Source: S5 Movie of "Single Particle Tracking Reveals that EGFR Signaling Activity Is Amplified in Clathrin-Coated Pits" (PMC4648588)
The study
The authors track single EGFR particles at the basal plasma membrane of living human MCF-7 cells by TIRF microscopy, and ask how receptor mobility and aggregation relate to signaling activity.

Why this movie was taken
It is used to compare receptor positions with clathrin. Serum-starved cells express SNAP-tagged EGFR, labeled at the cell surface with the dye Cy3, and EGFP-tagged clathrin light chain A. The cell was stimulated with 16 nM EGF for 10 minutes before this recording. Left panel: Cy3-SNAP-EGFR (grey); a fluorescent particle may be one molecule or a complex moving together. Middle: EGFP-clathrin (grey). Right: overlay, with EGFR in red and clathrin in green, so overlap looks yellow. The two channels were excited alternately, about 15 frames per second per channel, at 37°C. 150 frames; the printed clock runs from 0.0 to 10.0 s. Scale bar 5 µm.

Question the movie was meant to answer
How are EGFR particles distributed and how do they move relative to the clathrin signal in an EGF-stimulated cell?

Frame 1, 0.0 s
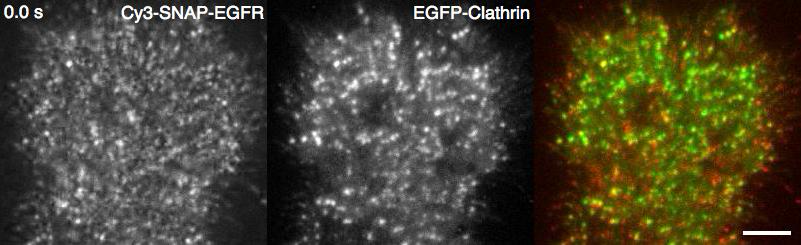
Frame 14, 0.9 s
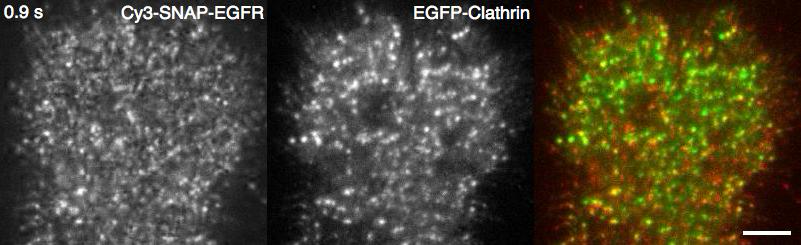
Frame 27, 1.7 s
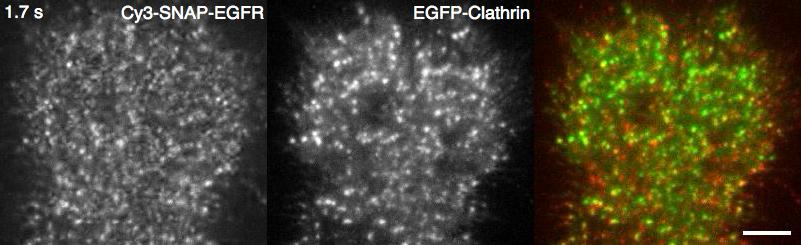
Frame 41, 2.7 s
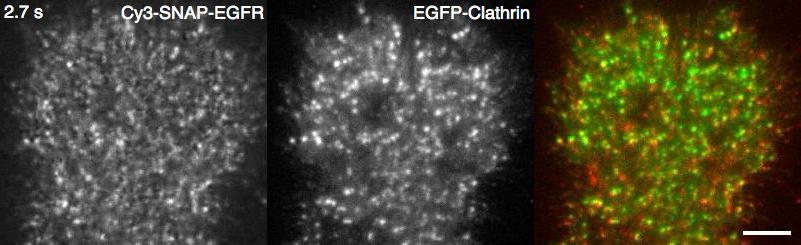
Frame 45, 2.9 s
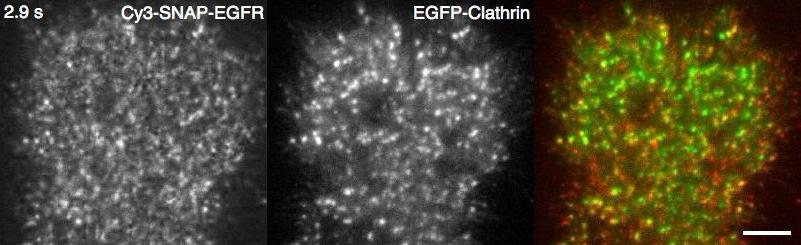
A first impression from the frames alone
A strong EGFR assembly persists for ten seconds with no matching clathrin punctum. Seen: the core returns to the same place in almost every sampled frame and is among the brightest EGFR sites at the end, while the notes find no clathrin punctum within about 0.7 µm. Known: EGFR is held by clathrin adaptors, but can also enter by clathrin-independent routes and can cluster by itself. Inference: this may be a clathrin-independent signaling or entry site, a site before coat assembly, an actin corral, a membrane fold, or an endosome near the glass. It matters because it separates receptor immobility from clathrin capture.

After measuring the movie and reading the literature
Bright receptor patch that clathrin only faintly joins
In one cell, one bright, broad patch of growth-factor receptors stayed in place for a whole ten-second recording beside, but not centred on, a clathrin cluster, and in the last two to three seconds a weak clathrin signal rose beneath it, for a reason the movie cannot show.

The evidence is one site in one cell. No other movie opened images clathrin, and no membrane, depth, AP2, actin or endosome marker exists, so cause and mechanism are untested.

Just below a clathrin-poor area of this EGF-stimulated MCF-7 cell, one EGFR patch stays bright in 150 of 150 frames and keeps its place. It is the eighth brightest of 275 EGFR peaks. This part of the first reader's observation holds. The patch is broad, about 0.7 by 1.4 um, and its lower end overlaps an irregular clathrin assembly.

Two parts of the clathrin claim fail. A weak clathrin shoulder lies 0.52 um away and bright clathrin 0.75 um away, so "none within 0.7 um" is too strong. And although frames 1-100 show no centred punctum, faint clathrin signal rises under the core from about frame 110. The first reader named a dim clathrin punctum there as the refuting result.

Is that late rise real? For: it is the largest late gain among 227 EGFR peaks; an upward step this large, at any time, occurs at no other EGFR peak and at none of 3000 random pixels; and most of it survives a focus fit. It is not bleed-through or drift alone. Against: steps of either sign as large occur at 8 of 227 peaks, sharpness falls at the same time with only four well-matched early frames, two other field positions gained nearly as much, other time windows contain equal or larger field maxima, and the signal is among the dimmest puncta. Nor does it generalise: of 25 bright EGFR sites that began unmatched, only this one gained at least 5 units.

The site is unusual but not unique in lacking clathrin: 25 of the top 100 EGFR peaks do early on, although among the 25 brightest 84% have clathrin within 0.31 um against 13% by chance. The best readings, inferred and almost equally likely, are a receptor patch at a clathrin plaque's edge or a sub-surface carrier or fold. A stable clathrin-independent domain is not established.

The source paper has the main point. It states that not all immobile EGFR colocalises with clathrin, suggests rafts or cytoskeleton, and in Fig 6A, which shows this cell, places overlapping immobile-EGFR circles at or beside this patch without a centred clathrin spot (by eye). What is left as new is the patch's breadth, its ten-second persistence and one dim late clathrin gain, too little for a conclusion.

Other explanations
1. Stable clathrin-independent domain or entry site. For: no centred punctum for 7 s; 25 of the top 100 EGFR peaks are likewise unmatched and nearly all stay so; the paper allows other immobilisers. Against, for this site: nearby plaque, late clathrin; untested by any marker. 12%.
2. Endosome, carrier or fold near the glass. For: large, elongated; 10 min after EGF; labelling preceded EGF, so labelled receptor may be internal; late change coincides with focus change; a paper opened cites macropinocytosis in MCF7 at about 16-32 nM EGF. Against: site hardly moves; no depth marker. 37%.
3. Focus or drift makes the clathrin gain. For: drift to about 0.55 px and slow loss of sharpness, lowest near frames 101-110. Against: clathrin slope at the core is only a few units per px; gain survives drift correction and a focus fit (+7.7). Focus-matched early frames are only 4. Not excluded. 13%.
4. Cy3 bleed-through. Against: fast fluctuation correlation -0.03 at the core, -0.20 to +0.15 at seven other sites; EGFR equally bright early without clathrin. <2%.
5. Chance crossings of diffusing receptors. Against: above null in 150 of 150 frames. <1%.

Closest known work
NEAREST: PMC4648588 (source, opened): same cell, same class (immobile EGFR without clathrin), apparently the same site in Fig 6A. Left as new: only its broad shape, its ten-second persistence and one dim late clathrin gain.
PMC8850434 (opened in passages): EGF causes EGFR clusters with clathrin correlation rising 0.15 to 0.36, still partial; flat lattices form by 15 min. Differs: HSC3 cells, population data in the passages read.
PMC13499156 (opened in passages): an exon-19 EGFR mutant forms puncta with little AP-2. Differs: mutant, AP-2.
PMC10170156 (opened in passages): EGFR confinement by tetraspanin and clathrin nanodomains; ligand-bound EGFR relies on clathrin and oligomerisation. Differs: tracks, 200-400 nm domains.
PMC11180189 (opened in passages): high-EGF non-clathrin entry via tubular invaginations at ER contacts. Differs: no such marker here.
PMC3589378 (opened in passages): clathrin knockdown blocks EGF-driven EGFR internalisation; cites MCF7 macropinocytosis.
PMC4185422, PMC2731173, PMC4327388: search abstracts only, not opened.

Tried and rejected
Misregistration (0 px global, <=1 px local); repeated frames (none); saturation (0.2% of EGFR pixels including labels); bleed-through; chance bright spot; drift alone. Without drift correction the late gain was z 3.3 and many field positions gained more. Focus: fit and any-time step test added; weakened but not excluded. Recurrence of late clathrin at other unmatched EGFR sites: tested, came out against (1 of 25 at >=5 units). A second apparently unmatched site at (120,143) was dropped: 0.37 um from a clathrin peak.

